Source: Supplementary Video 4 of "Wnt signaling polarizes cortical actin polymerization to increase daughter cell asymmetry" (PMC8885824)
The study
The authors film Q neuroblasts and their descendants dividing in living, anaesthetised first-stage (L1) C. elegans larvae, and ask how the sizes of the two daughter cells are set and what the actin cytoskeleton does in it.

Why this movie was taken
It is part of the basic description of the division of QR.p, the Q.p neuroblast on the right side of the animal, with no mutation or treatment stated. Green is GFP::moesinABD, an actin-binding domain that reports F-actin. Magenta is not explained in the movie caption; in the matching figures it is mCherry marking the plasma membrane and the histones (chromosomes). Single panel, spinning disk confocal, one frame every 90 s, printed clock from 0.0 to 37.5 min. No scale bar is visible in the frames supplied. Labels in the first frame name QR.p and, to its left, the neighbouring Q lineage cells QR.aa and QR.ap; the last frame labels the daughters QR.pa (anterior, left) and QR.pp (posterior, right).

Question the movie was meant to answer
Where is F-actin in the QR.p cell before, during and after its division, and does its distribution change over time?

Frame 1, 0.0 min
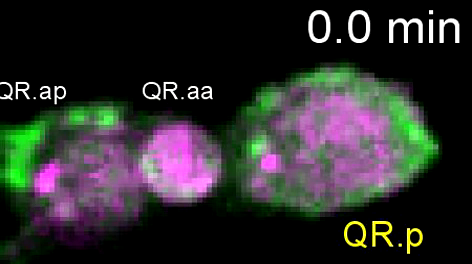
The Q neuroblasts generate sensory neurons and interneurons through divisions that also produce small cells fated to die. From other work, QR.a gives rise to the large, migratory QR.ap and the small, apoptotic QR.aa. QR.p normally divides into a larger anterior QR.pa, the precursor of two neurons, and a smaller posterior QR.pp, which dies. In QR.p this size difference has been linked to posterior displacement of the spindle, whereas QR.a relies more on asymmetric cortical myosin. Actomyosin contraction also drives cytokinesis, so the movie asks where F-actin lies as QR.p divides and whether either future daughter gains more of it.

QR.p has not yet divided: it is one large cell with broad, mottled mCherry signal inside and no condensed chromosome plate, consistent with interphase or early prophase. Its F-actin is mainly cortical but already uneven, with the strongest moesinABD signal along the tapered posterior end and smaller patches at the anterior side. This may be left over from migration, so it need not predict the division asymmetry. Ahead of it, QR.aa is small, round and densely labelled with mCherry, as expected for the smaller daughter. QR.ap has intense F-actin at its anterior front, probably a leading edge, and has apparently moved past its sister.

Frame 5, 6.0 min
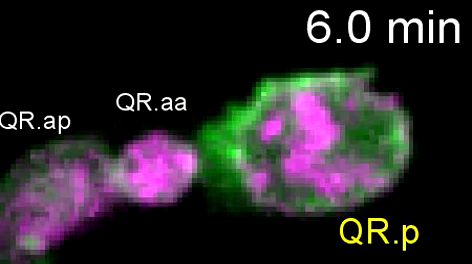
QR.p enters mitosis and its F-actin polarity reverses. Up to 3.0 min its histone-mCherry still fills a broad, mottled nuclear area. By 4.5 min this has condensed into a dense oblique band, leaving a chromatin-free region behind it. At 6.0 min the chromosomes are bent and irregular, which fits prometaphase better than an aligned metaphase plate. The nuclear envelope has probably broken down, though no marker here shows it.

The posterior taper rounds up and loses most of its strong F-actin by 4.5 min, as expected when mitotic cortical tension replaces a trailing shape, although a short posterior crescent is back at 6.0 min. The earlier posterior signal could therefore be a migration remnant, but its partial return leaves this unproven. Meanwhile, moesinABD builds up from 1.5 min into a broad anterior sheet facing QR.aa, with little mCherry in it. The sheet resembles a lamellipodium, probably made of branched actin, and it begins before the chromatin visibly condenses. If it persists, the larger daughter, QR.pa, would inherit it; whether it influences daughter size cannot be told yet.

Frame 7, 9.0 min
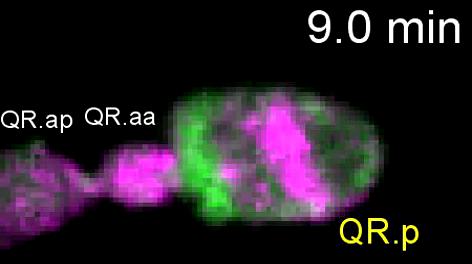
QR.p completes most of its chromosome alignment and reaches metaphase, or close to it, while its F-actin stays polarised to the front. The bent chromosomes at 6.0 min have gathered into a compact, oblique plate by 9.0 min. The plate's tilt reverses after 7.5 min, so the spindle is probably still rocking or rolling. The small mCherry spots in front of the plate are probably internal membrane rather than late-aligning chromosomes, because a compact spot already lay there, outside the nuclear area, from 0.0 to 3.0 min, before the chromatin condensed. A stray chromosome among them cannot be excluded.

The thin anterior sheet draws in as the cell rounds at 7.5 min, then F-actin forms a dense anterior band beside QR.aa. The lower cortex is briefly rich in F-actin at 7.5 min, but only the anterior enrichment persists; the posterior keeps a weak crescent. This polarity therefore precedes any furrow and is not contractile-ring actin.

The plate now lies slightly behind the cell's middle, consistent with the posterior spindle displacement known for QR.p, but the offset is small and depends on counting the actin-rich front as cell length.

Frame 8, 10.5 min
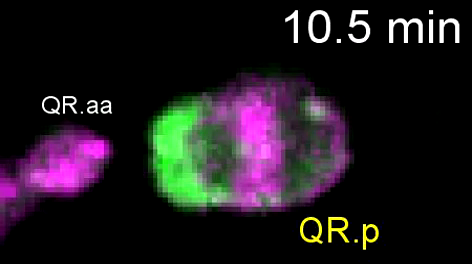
QR.p settles into metaphase with its spindle aligned to the body axis, and its F-actin polarity sharpens. The plate, oblique at 9.0 min, now stands across the cell, with chromatin-free regions on both sides where the spindle halves probably lie. Chromosomes have not separated and no furrow is visible. The plate is close to mid-cell, so the slight posterior offset noted earlier is not growing; any clear spindle displacement may come in anaphase.

F-actin fills a thicker, smoother anterior cap, while the posterior crescent fades to one small spot, leaving the mCherry-marked membrane visible there. Actin has probably assembled in front as it was lost behind, though cortical flow could contribute.

QR.aa, apart from QR.p at 7.5 min and touching it at 9.0 min, is separated from it by a gap again, so the contact comes and goes, probably as the cells or the animal shift. The cap persists across the gap, so it does not need continued visible contact with QR.aa, although thin connections could be out of focus.

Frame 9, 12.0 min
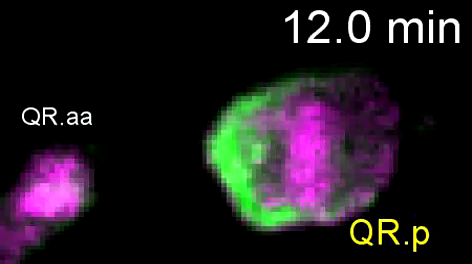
QR.p holds in metaphase while its anterior F-actin spreads from a thick cap into a thinner shell along the cortex. The chromosomes still form a single plate across the cell, only slightly behind the middle as at 10.5 min, so no posterior spindle shift has yet developed. The cell has become rounder and deeper, with no furrow.

The moesinABD signal now lines the whole anterior cortex and extends along both flanks, strongly on the lower side to about the plate and faintly along the upper. The cap has probably flattened against the rounding membrane, as lamellipodial actin merges with the cortex, though new assembly or a tilt of the cell could give the same pattern. The last posterior spot is gone, leaving mainly mCherry-marked membrane there. A small F-actin spot behind the cap could be a membrane fold or internal actin.

The gap to QR.aa has widened sharply, so the polarity still does not depend on visible contact with that cell.

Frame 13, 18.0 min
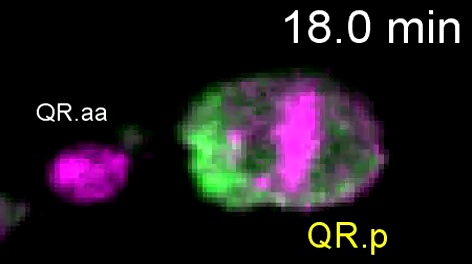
QR.p stays in metaphase, about nine minutes since its plate formed. The chromosomes still form one plate across the cell, tighter and straighter at 18.0 min, so sister chromatids have not visibly separated. The spindle checkpoint may still be active, but no marker shows this. The cell has lengthened along the body axis, yet the plate remains only slightly behind mid-cell.

The anterior F-actin polarity persists but becomes lopsided. The shell that lined both flanks at 12.0 min gathers into a dense band at the lower front from 13.5 to 16.5 min, leaving the upper front thin, then forms separate patches over more of the front by 18.0 min. The front's total signal hardly changes meanwhile, so the cap is probably being rearranged by turnover rather than lost, although cell tilt could contribute. Some F-actin returns to the lower posterior cortex, and a fine F-actin spike trails from the rear tip at 15.0 min, perhaps a retraction fibre. There is no equatorial ring or clear furrow.

QR.aa touches QR.p again at 13.5 min before separating. QR.aa now loses nearly all its moesinABD signal, which was strong at 0.0–3.0 min, while its mCherry stays bright, so defocus is not the cause. Its actin may be breaking down, or its GFP may be quenched by acid inside an engulfing cell, which mCherry resists. Either would fit an early apoptotic fate, but neither is shown.

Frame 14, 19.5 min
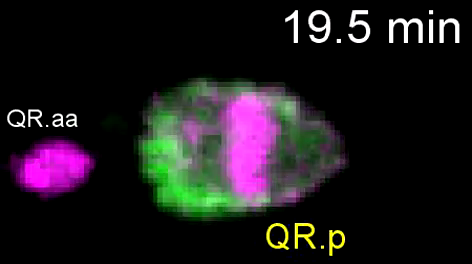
QR.p is still in metaphase or only just entering anaphase, and it now becomes asymmetric in shape. The chromosome plate is thicker along the spindle axis and reaches nearly from cortex to cortex, but no gap divides it. Sister chromatids could be starting to part below the resolution of this movie, or the plate may simply have tilted.

The plate is still only slightly behind mid-length, but the posterior half has narrowed from a rounded dome to a cone while the anterior half stays broad. A cut at the plate would therefore already give the posterior daughter less volume, without a large spindle shift. One frame cannot show whether this taper will last.

F-actin again forms a more continuous band around the anterior and along the lower flank to the plate, so the patchiness at 18.0 min was probably turnover rather than loss of polarity. The lower posterior F-actin seen then has faded, though a small patch sits on the upper flank just behind the plate. No paired equatorial bands or furrow mark a contractile ring yet.

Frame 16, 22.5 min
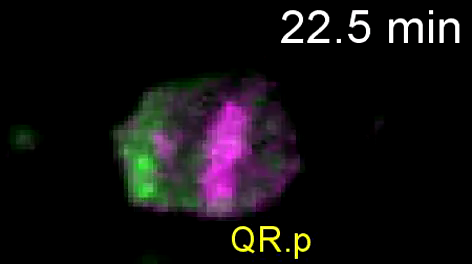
QR.p remains in metaphase, and its chromosome plate appears closer to the posterior. The plate thins and tilts by 22.5 min without splitting, so the thick plate at 19.5 min was probably tilt rather than the start of anaphase. The posterior cone was also temporary: it is rounder by 21.0 min, apart from a fine F-actin spike at its tip, and shorter by 22.5 min. The plate-to-front distance stays about the same while the plate-to-rear distance shrinks by about a fifth, so the offset does not require spindle movement. The rear may have drawn in, but the whole cell is dimmer at 22.5 min, so a focus change could also hide part of the rear.

F-actin forms an anterior shell at 21.0 min, with a streak along the lower posterior cortex. By 22.5 min that streak is gone, and the anterior signal is weaker and concentrated at the lower front. Turnover may contribute, but the same focus change could exaggerate the loss. The anterior bias survives, with no paired equatorial F-actin or furrow. QR.aa is no longer in view, which says nothing about its fate.

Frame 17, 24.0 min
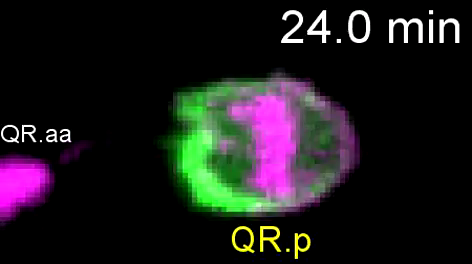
QR.p is still in metaphase, about 15 minutes after its plate formed, and its anterior F-actin polarity is fully intact. The moesinABD signal again forms a thick cortical shell around the front and along the lower flank as far as the plate. The posterior cortex shows mainly mCherry-marked membrane, with faint F-actin and a small patch on the upper flank. Because the chromosomes and membrane also recover brightness, the weak anterior signal at 22.5 min was probably largely defocus rather than actin loss.

The plate stands upright again and lies only slightly behind mid-length, so the clearer posterior offset at 22.5 min was not sustained. A short mCherry spur projects forward from its upper end, perhaps a tilted plate edge, a chromosome out of line, or an internal membrane spot lying against the plate. Sister chromatids have not visibly separated. The shell's lower end reaches the plate without a matching band above, so it is not yet a contractile ring.

QR.aa is back in view, compact and densely labelled with mCherry but still almost without moesinABD signal, well ahead of QR.p; it has not been cleared.

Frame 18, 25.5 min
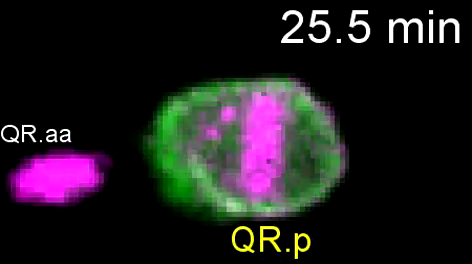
QR.p is still in metaphase, but its F-actin becomes more evenly shared around the cortex. The dense anterior shell at 24.0 min is dimmer and broader, and moesinABD now traces a thin, nearly continuous line around the posterior, which was mainly mCherry-marked membrane. Actin turnover probably redistributes filaments, though a focus change could lower the anterior peak. The front still holds the most, so the polarity weakens without being lost.

At the lower front, F-actin extends beyond an inner, mCherry-containing line, recalling the sheet at 6.0 min and probably a renewed protrusion or a tilted view of the cortex. The front lengthens while the plate-to-rear distance barely changes, so the plate's greater posterior offset need not mean that the spindle moved.

The chromosomes remain one upright plate with no furrow. Two separate mCherry spots now lie ahead of it. Similar spots have been in the front cytoplasm since before chromosome condensation, so these are more likely internal membrane than unaligned chromosomes. QR.aa, elongated and compact, is closer to QR.p again.

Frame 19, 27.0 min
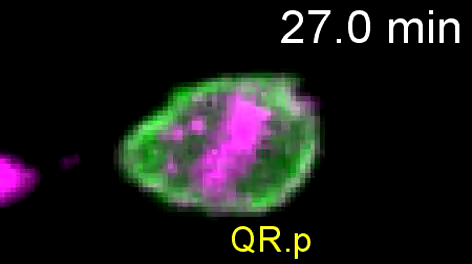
QR.p is still in metaphase, but its spindle has tilted and its F-actin now lines nearly the whole cortex. The chromosomes form one oblique band, with its lower end toward the front, and no gap divides it. As at 22.5 min, this is probably rocking or cell rotation rather than anaphase. The plate moves forward with the whole cell and stays slightly behind mid-length, so the spindle shows no net posterior shift.

The broad, blurred sheet at the lower front is gone. The front narrows into a cone edged by thin cortical F-actin, so the sheet has probably been drawn in or turned out of view. The thin posterior line seen at 25.5 min brightens, especially low down, until the rear holds about as much F-actin as the front. In this view the anterior bias is therefore lost for the moment, probably through cortical turnover, although tilt could contribute. There is still no equatorial band or furrow.

The mCherry spots ahead of the plate persist and stay apart from it as it tilts, which again suits internal membrane better than chromosomes on the spindle. QR.aa is farther ahead again.

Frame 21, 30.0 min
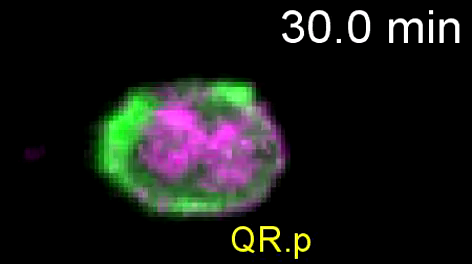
QR.p enters anaphase after roughly 20 minutes with its chromosomes in a plate, and its anterior F-actin polarity returns just beforehand. At 28.5 min the chromosomes are still one upright plate, while moesinABD forms a thick anterior crescent reaching along the lower flank to the plate and the posterior cortex is nearly bare. The even cortex at 27.0 min was therefore a passing state, not a lasting loss of polarity.

By 30.0 min the chromatin forms two masses along the body axis, joined at a narrow waist. The anterior mass looks broader, but sister sets carry equal DNA, so tilt or uneven decondensation probably explains this. The waist lies somewhat behind mid-length, which would favour a larger QR.pa.

The anterior cap remains but is thinner, and F-actin patches appear on both flanks near the waist, the upper one farther back. They could be an oblique early contractile ring, though no clear furrow has formed. One forward mCherry spot is bright at 28.5 min and no longer distinct at 30.0 min. Spots like it date from before condensation, so it has more probably been masked by the spreading anterior chromatin or moved out of focus than joined the plate as a late chromosome.

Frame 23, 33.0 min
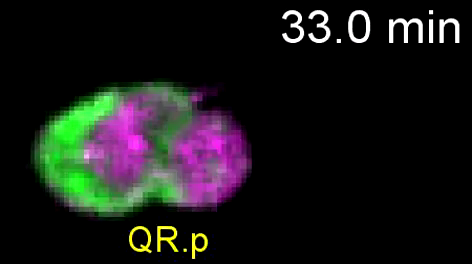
QR.p completes chromosome separation and starts cytokinesis, with nearly all its strong F-actin on the QR.pa side. By 31.5 min the waist joining the chromatin masses has become a clear gap. The masses move apart by about half their 30.0 min spacing in that 1.5 min and barely further by 33.0 min, and the cell lengthens along the body axis.

The lower flank indents at 31.5 min and forms a deep, F-actin-lined furrow by 33.0 min, while the upper notch lies farther back. This oblique furrow matches the flank patches at 30.0 min, supporting their reading as an early contractile ring, in which myosin probably pulls on actin. Faint F-actin between the masses could be the ring's near or far side. The furrow lies behind mid-length, leaving the future QR.pa with roughly 2.8 times the area of the future QR.pp in this view at 33.0 min.

The anterior cap persists as a broad crescent distinct from the furrow, whereas the future QR.pp shows mostly mCherry and little F-actin. QR.pa therefore stands to inherit the cap, but this correlation cannot show that the cap sets daughter size. Abscission is not resolved.

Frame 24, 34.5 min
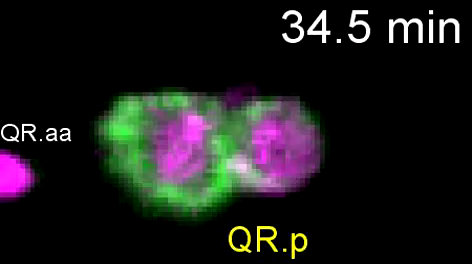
Cytokinesis advances quickly: QR.p becomes two rounded lobes joined by a narrow neck, with the future QR.pa clearly larger than QR.pp. The upper and lower notches, offset at 33.0 min, now lie nearly opposite each other, so the oblique furrow has straightened or the pair has rolled. Total length hardly changes, which fits the furrow pinching the cell rather than further elongation.

F-actin also reorganises. The thick anterior cap thins into patches, while moesinABD now rings most of QR.pa and is strong along its side of the new boundary. Ring constriction probably contributes boundary F-actin as the cap turns over, although a focus shift could exaggerate the cap's loss. QR.pp has F-actin mainly beside the neck; its far cortex remains poor. A small spot rich in both markers at the lower neck could be compacted ring and folded membrane, perhaps a forming midbody, but abscission cannot be judged.

QR.aa is visible again ahead, still dense and uncleared.

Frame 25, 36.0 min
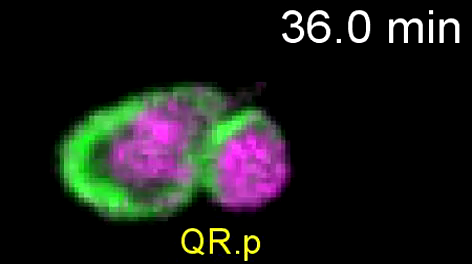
The division has produced two unequal cells, and QR.pa shows strong front-biased F-actin again. The moesinABD signal, patchy around QR.pa at 34.5 min, now forms a thick, continuous crescent around its front and both anterior flanks, ahead of a dim strip of cytoplasm. The cap's thinning was therefore temporary or partly a focus effect. QR.pa has also lengthened, so this actin could be supporting renewed protrusion. The pair lies farther forward than at 34.5 min but no farther than at 33.0 min, so movement of the animal explains its position better than migration.

At the boundary, F-actin weakens on the QR.pa side and becomes strongest along the upper front edge of QR.pp, probably furrow actin being redistributed. QR.pp's rear cortex remains poor in F-actin. The two-marker spot at the lower neck is gone, so a persistent midbody is not supported, and abscission remains unresolved.

Both chromatin masses are broad and mottled, consistent with decondensation and nuclear re-formation.

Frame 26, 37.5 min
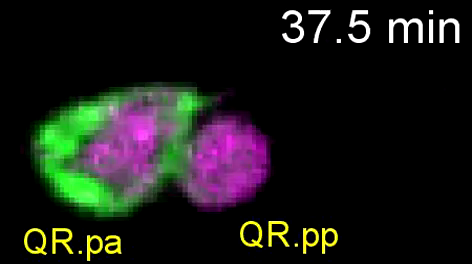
QR.pa ends the movie with nearly all the F-actin, while QR.pp becomes a small, rounded cell with almost none. The streak on QR.pp's upper front edge at 36.0 min is gone. Boundary F-actin now lies mainly on the QR.pa side, with a bright patch at its upper rear corner. QR.pp therefore did not keep the furrow actin, which probably disassembled, though tilt could have reassigned some overlapping signal to QR.pa.

QR.pa's smooth anterior crescent breaks into thick patches extending inward from the front cortex, probably through turnover or local protrusion. Both cells shift forward by similar amounts, so animal movement or joint displacement explains this better than QR.pa crawling alone. A narrow cleft now separates most of their bodies, but abscission remains unresolved.

Overall, F-actin starts posterior-rich, becomes anterior-biased before metaphase with fluctuations, joins the furrow, and passes mainly to QR.pa. Apoptosis of QR.pp is not shown.

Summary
QR.p is a migrating neuroblast that divides into a larger anterior QR.pa and a smaller posterior QR.pp. From other work, QR.pa makes neurons, QR.pp dies, and the size difference depends on the spindle [PMC11125515]. At 0.0 min, QR.p's F-actin is uneven and strongest at its tapered rear, possibly a remnant of migration. From 1.5 min, F-actin builds up in front, before visible chromatin condensation at 4.5 min. The cell rounds, and its chromosomes form a plate by about 9.0 min that persists to 28.5 min. The plate sits slightly behind mid-length, with no sustained further shift. Meanwhile the anterior cap thickens, spreads, gathers at the lower front, evens out (25.5–27.0 min) and re-forms, probably through actin turnover, although focus and tilt contribute. Chromosomes separate at 30.0–31.5 min. Flank F-actin at 30.0 min precedes a furrow at 31.5–33.0 min, probably the actomyosin ring. By 37.5 min, QR.pa holds nearly all the F-actin and about 2.6 times the area of QR.pp. Ahead of QR.p, QR.aa loses nearly all its moesinABD signal by 15.0–18.0 min while its mCherry stays bright. Abscission and QR.pp death are not shown.

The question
The movie answers this clearly for one cell. F-actin is mainly cortical and changes over time. Before division it is posterior-rich (0.0 min), then shifts to the anterior (from 3.0–4.5 min, firmly by 7.5–9.0 min). In metaphase it forms an anterior shell (12.0, 24.0, 28.5 min), with a transiently even cortex by 27.0 min. In anaphase and cytokinesis it occupies both the anterior cap and the furrow (30.0–33.0 min). Afterwards it is mainly in QR.pa, at its front and its boundary with QR.pp (36.0–37.5 min). The movie answers only partly how the pattern changes, because focus and tilt affect brightness, and it cannot show that F-actin sets daughter size.

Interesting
1. QR.p keeps a chromosome plate for about 20 minutes. Another QR.p recording from this study keeps one for roughly 13 minutes, but a QL.p recording for only about 2. Late chromosomes are a weak explanation, because the mCherry spots ahead of the plate were already outside the nucleus before condensation and are probably membrane. Anaesthesia, light or the markers could slow mitosis; imaging with comparable F-actin, membrane and histone markers delayed Q divisions about twofold [PMC4749177]. The duration is fairly certain; the cause is not. Test with kinetochore and checkpoint reporters, checkpoint mutants and lower light.

2. Anterior F-actin appears before visible condensation and repeatedly weakens and recovers. A migratory front could be carried into mitosis, but QL.p also becomes F-actin-rich in front during metaphase in this study, although QL.p hardly migrates then [PMC4749177]. A mitotic polarity cue is therefore at least as likely. The Arp2/3 subunit ARX-2 also gathers at the front of QR.p in late metaphase and cytokinesis in another recording, so branched actin is plausible. I am confident of the early onset, less so of the fluctuations. Test with faster volumetric imaging, photobleaching and acute Arp2/3 inhibition.

3. QR.pp ends much smaller although the metaphase plate is only slightly posterior. In QL.p the two halves are nearly equal in volume at metaphase (ratio 1.15) but the daughters differ about 3.3-fold [PMC12322191], so most asymmetry probably arises after metaphase. Anaphase spindle movement, furrow position or unequal cortical expansion could do this; in another QR.p recording the anterior surface bulges during cytokinesis. The unequal outcome is clear; the mechanism is a guess from one optical view. Test by measuring volumes with spindle-pole and myosin markers, and by locally disrupting anterior actin at anaphase.

